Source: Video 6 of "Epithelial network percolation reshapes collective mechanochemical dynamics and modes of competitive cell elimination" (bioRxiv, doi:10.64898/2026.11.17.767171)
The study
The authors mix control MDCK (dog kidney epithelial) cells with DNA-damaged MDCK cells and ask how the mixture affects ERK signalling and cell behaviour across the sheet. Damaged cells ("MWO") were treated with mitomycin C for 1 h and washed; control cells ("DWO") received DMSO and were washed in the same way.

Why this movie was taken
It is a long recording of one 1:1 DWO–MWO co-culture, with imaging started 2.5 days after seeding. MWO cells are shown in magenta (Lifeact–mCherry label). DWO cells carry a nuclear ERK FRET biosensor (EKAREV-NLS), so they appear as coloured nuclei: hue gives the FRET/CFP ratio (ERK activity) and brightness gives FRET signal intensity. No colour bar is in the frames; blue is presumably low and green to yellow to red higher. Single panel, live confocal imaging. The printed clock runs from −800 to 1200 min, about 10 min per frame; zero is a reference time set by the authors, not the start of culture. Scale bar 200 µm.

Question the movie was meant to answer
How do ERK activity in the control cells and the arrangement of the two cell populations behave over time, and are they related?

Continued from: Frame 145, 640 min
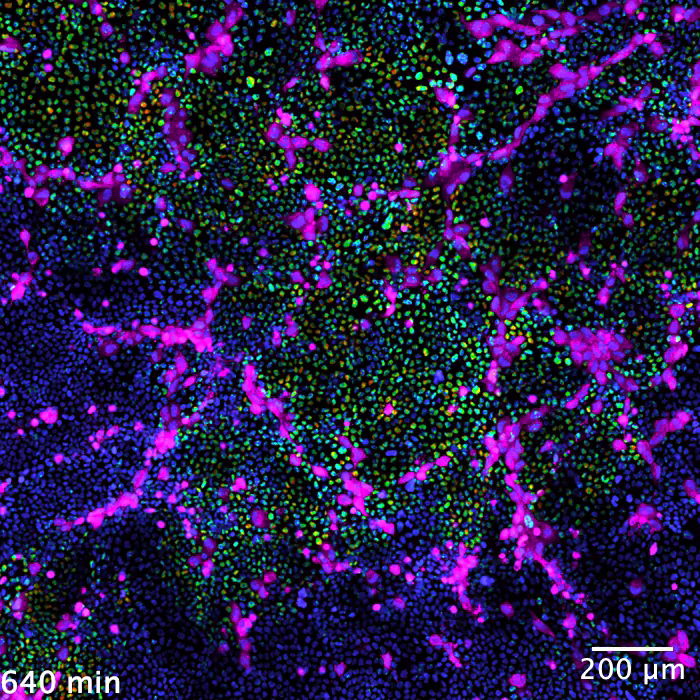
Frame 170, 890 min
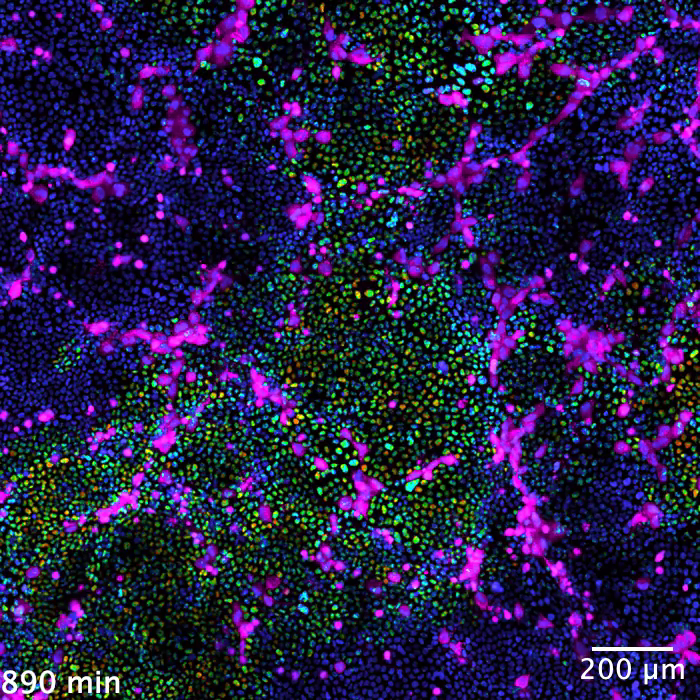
DWO cells now repeat an ordered ERK cycle that has slowed to about 110–115 min, from 90–100 in the last interval, and the upper-right tissue, until now only weakly active, joins at full strength. Left and bottom tissue fire at 680 min, upper-left and upper-right tissue at 720–740, and the centre and lower left at 760–770; nearly the same sequence recurs at 800–810, 850 and 880–890. Longer refractory recovery or weaker coupling could slow it.

The single clockwise rotor I proposed now looks too simple. The left half still turns clockwise, though its centre of rotation shifts to just above the junction, while from about 780 a second, counter-rotating centre can be followed from near the lower-right MWO cluster toward the right edge: activity there runs from bottom to right before the centre fires. The two waves converge centrally. At 850 the right-of-centre MWO cord again roughly divides active from quiet tissue; by 890 the active side has switched, so the cord may delay relay without blocking it.

The scaffold outlasts both cycles but thins, with more MWO cells reduced to small round bodies, probably being extruded, and the upper-centre column shortening. The large nuclei above it follow the rhythm, high at 760 and 890, and the lower-right cluster's nucleus now flares together with its DWO neighbours.

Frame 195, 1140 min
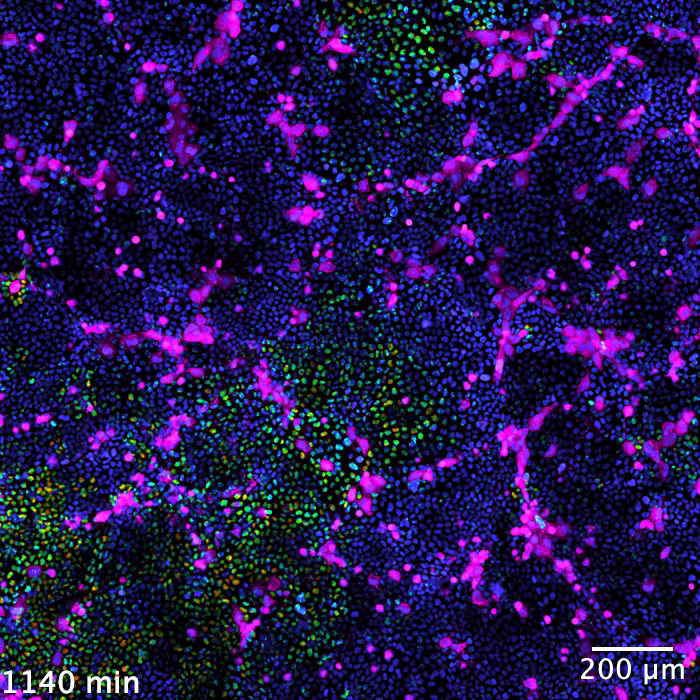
DWO cells complete two more ERK cycles of nearly 120 min each, so the rhythm is still lengthening slowly. In the first, activity fills the upper-left and right-hand tissue at 940–960 min and meets in the centre at 980–1000. Then, on the left, activity returns to the lower left at 1020, the upper left at 1060 and the upper-centre tissue at 1100, and reappears in the centre and lower left at 1140. On the other side, bottom and lower-right cells fire at 1060, before DWO cells left of the right-of-centre cord at 1100. Both routes lead to the centre, which strengthens the counter-rotating reading.

Activity passes from one side of that cord to the other and then inward at very roughly 15 µm/min, so the MWO cells do not stop it. The lower-right cluster's nucleus fires with its DWO neighbours at 960 but then about 30 min ahead of them at 1050, and it flares briefly at 1140 while they are quiet. It seems to keep a shorter period of its own, near 90 min.

Meanwhile, the MWO scaffold loses links: the left-of-centre strand fragments, the upper-centre column breaks and the diagonal cord's far end retracts. Cycling therefore does not need an unbroken network.

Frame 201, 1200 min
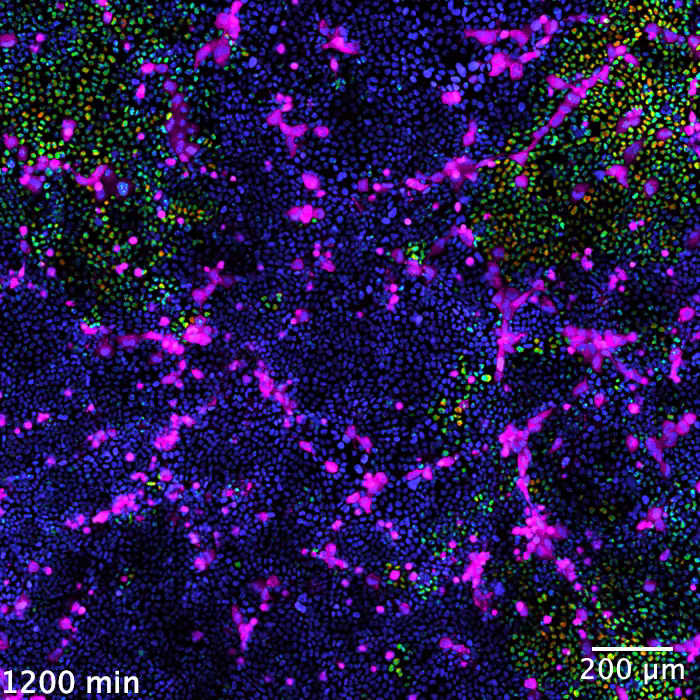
DWO cells start another ERK cycle on time, with activity entering the right half from a new place. On the left, lower-left cells fade as activity passes up the left margin by 1170 min, fills the upper-left tissue by 1190 and turns inward toward the left-of-centre MWO junction by 1200. That is about 120–130 min after the last upper-left bout and still clockwise.

On the right, a small active patch appears by 1150 inside the domain beside the lower part of the right-of-centre cord, then spreads outward at very roughly 10 µm/min while its middle dims. This fits neighbour relay from a local focus with a refractory wake, so a mirror-image rotor no longer accounts for this side. Upper-right cells fire separately, on both sides of the diagonal cord, perhaps triggered from beyond the field.

MWO cords barely move in this hour, so they may shape the waves' routes, but their rearrangement does not track each cycle. The lower-right cluster's nucleus stays low while DWO cells around it fire at 1170–1190, its own brief flare having come about 40–50 min earlier, so it runs ahead of its neighbours instead of following them.

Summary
DWO and MWO cells share one sheet, where contractility and MWO–MWO adhesion probably hold the damaged cells in cords while DWO cells pack the domains between. At −800 min the populations are already partly sorted. Cords then join and break, but the balance is toward loss: MWO area falls steadily, by more than half over the movie, and between about −170 and −20 min the long-range MWO network comes apart, so that DWO domains open into one another. DWO ERK activity stays sparse and local at first, rising slowly from about −300 min. From about 70 min it becomes collective: whole DWO domains fire in sequence, then fall quiet. From about 310 min fronts can be followed, and the left half repeats a clockwise order around the left-of-centre MWO junction. Upper-right tissue joins fully only at about 720–740 min; a counter-rotating wave then runs on the right from about 780 min, replaced by a local focus at 1150 min. The cycle lengthens gradually, from about 80–90 to 120–125 min, while its amplitude grows. Relay between DWO neighbours followed by feedback inhibition fits best, although coupled oscillators with shifted phases remain possible.

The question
The movie answers this partly. ERK behaviour in DWO cells is clear: scattered pulses (−800 to 60 min) give way to recurring, ordered waves (470 and 1200 min). MWO arrangement is also clear: a branching network at −800 min loses long-range connection around −100 min and is reduced to short strands and round bodies by 1200 min. The two are related in order: MWO disconnection and joining of DWO domains come first, and the first collective bout follows within roughly 100–250 min. Sorting also begins without waves, so sheet-wide ERK activity is not needed for it, and cord rearrangement does not track single cycles. Companion recordings fit the idea that MWO tissue damps DWO activity: DWO-only sheets show higher and more variable ERK than 1:1 mixtures, and large DWO islands surrounded by MWO cells are more active than small ones. One unperturbed field still cannot prove that joining the domains releases the waves, or exclude that later waves speed MWO loss.

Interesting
1. MWO cells cover much less area by 1200 min, and small round MWO bodies become about ten times commoner. Damaged cells are probably being extruded or dying as well as compacting. I am confident of the shrinkage and rounding, not the cause. Z-stacks, a caspase reporter and counts of MWO nuclei would separate these.

2. The DWO rhythm starts only after DWO domains connect, then slows while the MWO network thins. A connected DWO region may need to be large enough for relay to sustain itself, and longer re-entrant paths or stronger feedback could lengthen the cycle. The onset and slowing are fairly secure; the explanation is speculative. Keep domains separate with inert barriers, or cut connecting passages, and ask whether waves stop; then block EGFR or ligand shedding.

3. A large nucleus in the lower-right MWO cluster flares roughly every 80–150 min from −730 min, long before its DWO neighbours do anything collective. It then fires nearly in step with them from about 470 to 960 min and runs ahead of them at 1050 and 1140 min. It may be a sensor-positive MWO cell or an unusual DWO cell whose own ERK rhythm is temporarily entrained by the waves. Its timing is clear, its identity is not. Image the sensor channels without the Lifeact overlay and compare many such nuclei.

